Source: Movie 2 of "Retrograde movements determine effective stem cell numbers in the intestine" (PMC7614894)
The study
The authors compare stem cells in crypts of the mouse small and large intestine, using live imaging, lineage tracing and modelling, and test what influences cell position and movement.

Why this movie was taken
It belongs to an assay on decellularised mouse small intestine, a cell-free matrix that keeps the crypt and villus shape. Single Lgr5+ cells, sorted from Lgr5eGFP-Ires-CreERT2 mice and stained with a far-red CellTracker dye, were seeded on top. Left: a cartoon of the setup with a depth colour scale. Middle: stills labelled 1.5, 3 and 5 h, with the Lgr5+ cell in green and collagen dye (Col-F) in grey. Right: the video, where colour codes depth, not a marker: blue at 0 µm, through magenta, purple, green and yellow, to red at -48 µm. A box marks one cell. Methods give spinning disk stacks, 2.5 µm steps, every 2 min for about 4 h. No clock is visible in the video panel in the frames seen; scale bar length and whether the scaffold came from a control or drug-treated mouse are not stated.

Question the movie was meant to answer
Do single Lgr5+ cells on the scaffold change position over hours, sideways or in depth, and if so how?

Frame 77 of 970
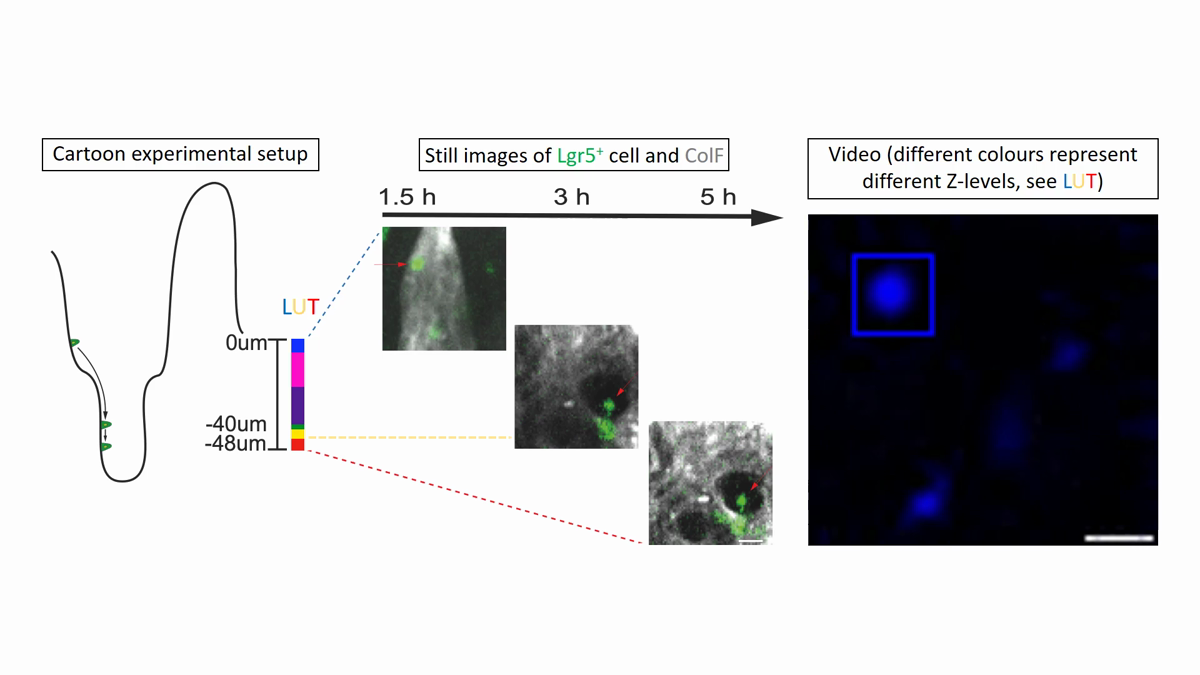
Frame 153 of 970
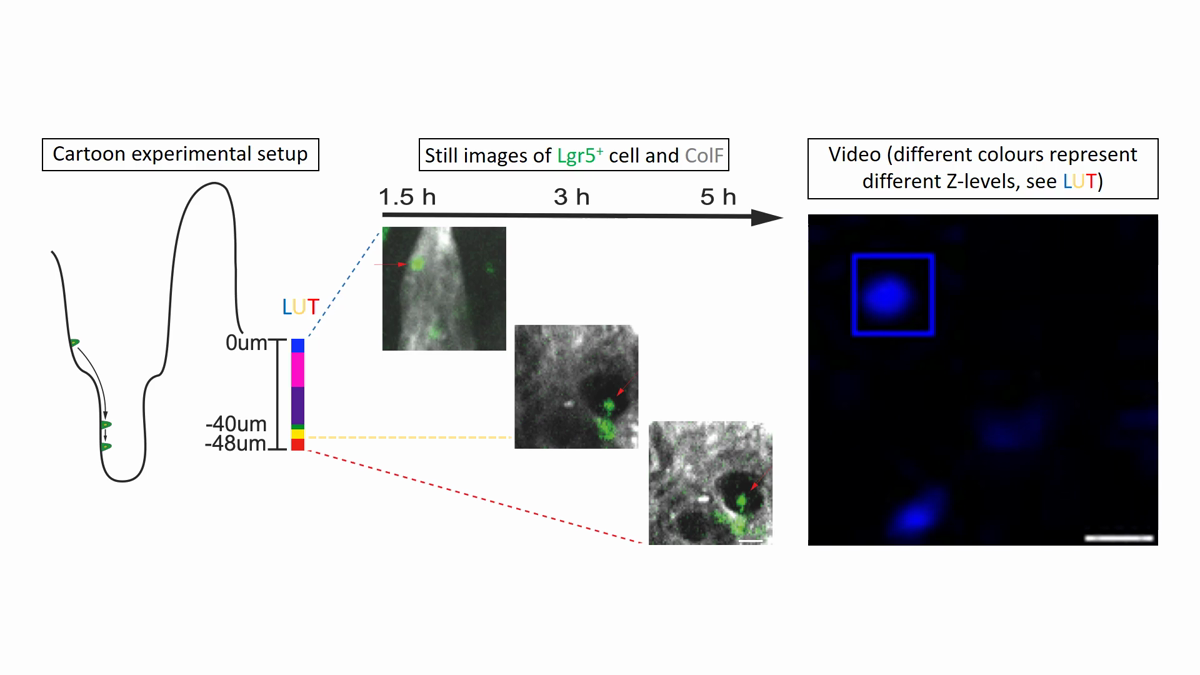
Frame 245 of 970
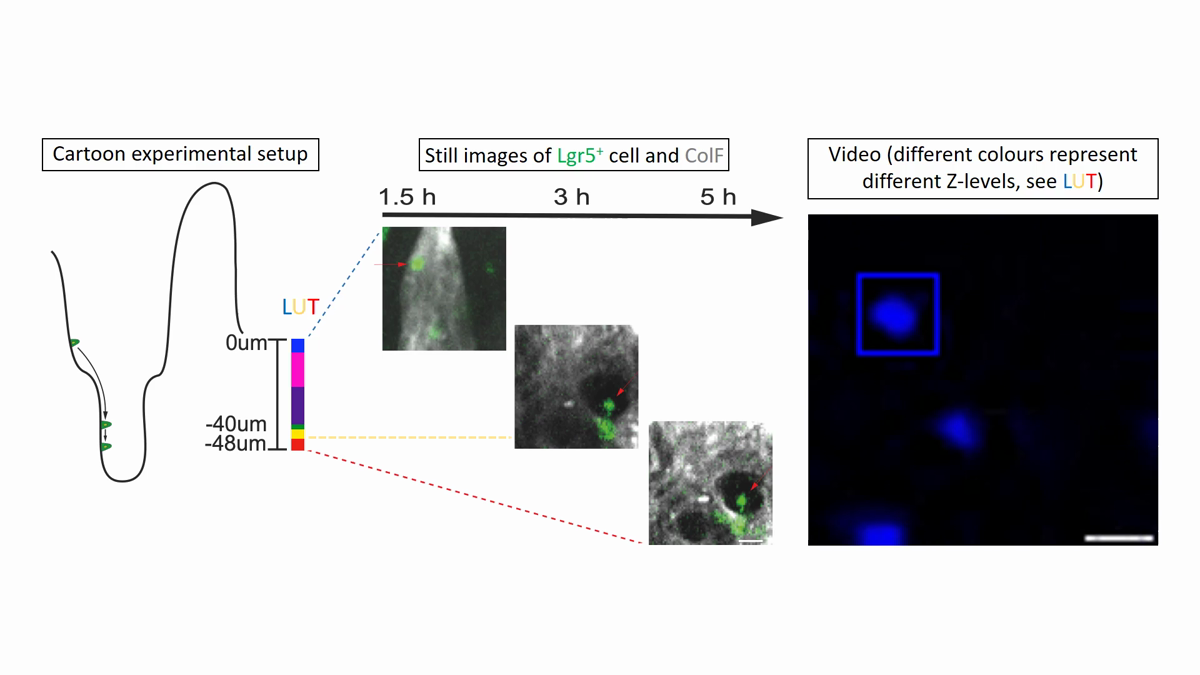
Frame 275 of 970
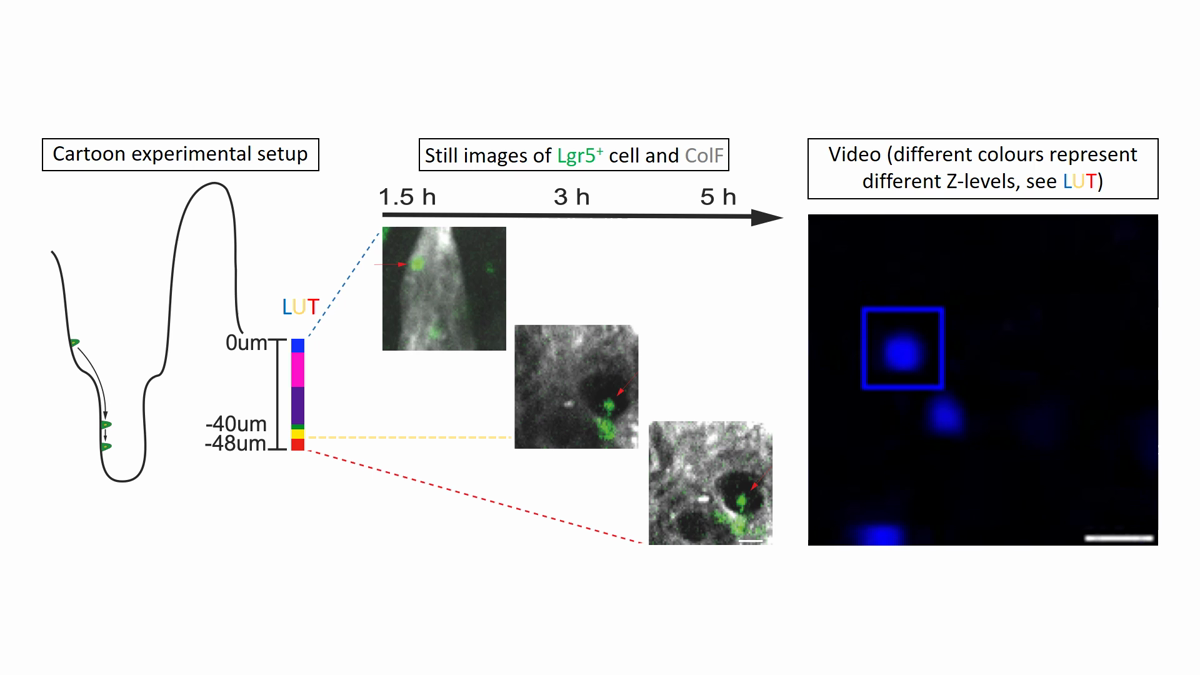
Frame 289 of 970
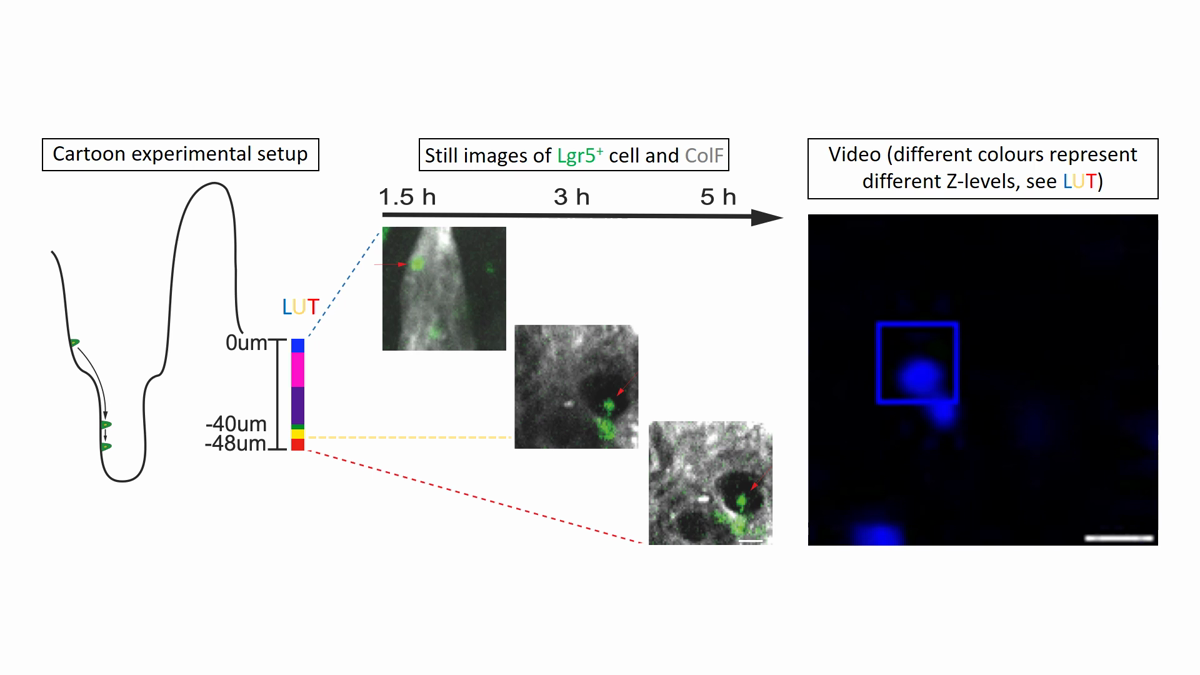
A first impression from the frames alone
The deep cells may be the earlier cells that crossed the field and dimmed, which had sunk before the tracked cell. Seen: from frame 77 to 153 the cell across the field travels toward the centre and dims until it joins the faint central signal. The outer end of that joined signal lies close to where a haze is visible from about frames 245-301 and where the mass appears at frame 305. The faint central signal of frames 129-232 also lies near the deep boxed cell's lateral position. Inference: the gradual dimming with travel could be the only descent caught in progress. The mass, and possibly even the boxed deep cell, could descend from these neighbours. The recovery of a bright central signal at frame 245 could then be a different cell. No note linked these positions.

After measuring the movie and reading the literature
Fading neighbour may mark the later deep cells
One unmarked cell in this film drifts across the field and fades, and a faint haze near where it vanished later lies over a deeper clump of cells, but there was light over that spot before the cell arrived and no cell is ever shown sinking.

The test that would decide this, the depth of each cell over time, cannot be run: the movie shows one plane per image. A check added on review also went against the idea.

The movie follows one boxed Lgr5+ cell from a shallow plane, coloured blue, to crypt level. The question is whether unboxed neighbours got there first.

What is seen: one cell on the far right travels down and inward, and from frames 69 to 145 its signal falls about sevenfold, with one rebound at 115, while the lower-left cell keeps its brightness. It then merges with a faint central signal, and between about frames 167 and 237 the two cannot be told apart. A weak haze appears close by at frame 251. In three of the four haze images tested, fewer than 1% of shifted copies of the later mass fit as well.

What counts against it: shallow light over the mass's footprint was two to three times stronger at frames 9-41, when a central cell lay there and the far cell was still distant. The mass may therefore have been below already, or have come from that central cell. The haze also barely exceeds the brightest spots of a control window.

One new detail holds for one still. The collagen image at 1.5 h matches frame 55 (r = 0.86 without the boxed cell), and there the far cell lies on dark ground beside the villus, unlike two other cells. It could settle without crawling; whether it touches matrix at another depth is untested.

The deep boxed cell is unlikely to come from the dimmed cells: its site is near background from frame 191 to 297, and the central signal lies about a cell width away. The bright central signal at frame 245, after a 35 px move and a near tripling of peak, is either the central cell back in focus or another cell; it ends at the small deep satellite.

The display goes from blue to green in one step, with no magenta or purple image. The boxed cell shifts about 81 px there, against a median step of 4 px, so even its path is not continuous on screen. Missing images, a fast fall or a change of cell remain possible, as does a joint move of the boxed pair.

The paper reports crypt Z motility as averages from full stacks; I found no discussion of neighbours. Movie 1 cannot test this, and the searches found no live lineage in an acellular crypt. The finding is an open question about one field, not a result.

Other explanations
1. The mass was already below, or came from the central cell or cells seen at frames 9-41, and the far cell only drifted in or out of focus. About 45%, now ahead. For: early light over the footprint; the unboxed pattern stays nearly in place at the blue-green switch (best shift 8,4 px, r = 0.50, 303 to 313). Against: nothing direct; the deep plane is not shown early.
2. The blue pair moved together and the boxed cell's neighbour became the mass. About 15%. For: a shift near (100,30) gives r = 0.43-0.60 and beats near-zero for frames 251-267. Against: the lower-left edge cell does not make that shift.
3. Field-wide bleaching. Below 5%. Death or dye loss in this one cell is not excluded.
4. Haze from compression or display scaling. About 10%: it barely exceeds control maxima, but recurs in four images.
5. The far cell moved up out of focus. About 10%; one plane gives no direction.
These overlap, so they need not sum to one.

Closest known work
PMC7614894 (opened) is nearest: same assay, Z motility in crypts averaged over tracks. Left as new: only a possible, unproven origin for one unmarked mass. PMC12062895 (opened): colonic tumour-organoid (AKP) cells repopulate decellularised mouse colon, counted in fixed sections after 3 days; no live paths or depth. PMC4022101 (abstract only): rat decellularised bowel keeps villus-crypt form. PMC7518267 (abstract only): seeding closed microwells relies on sedimentation; relevant only to passive settling.

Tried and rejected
Haze-mass match as proof of arrival: weakened, because the footprint was brighter at frames 9-41. Field-wide bleaching: rejected with the lower-left cell. Width growth as a sign of defocus: none clear, not informative. Whole-field shift between colours: near-zero and about (100,30) both match; not settled. Deep boxed cell as descendant of the dim signals: no precursor at its site just before the switch. My first crop missed the top 64 px; repeated on the full panel. The boxed step of 100 px in a check is inflated by the touching mass; peaks give about 81 px.

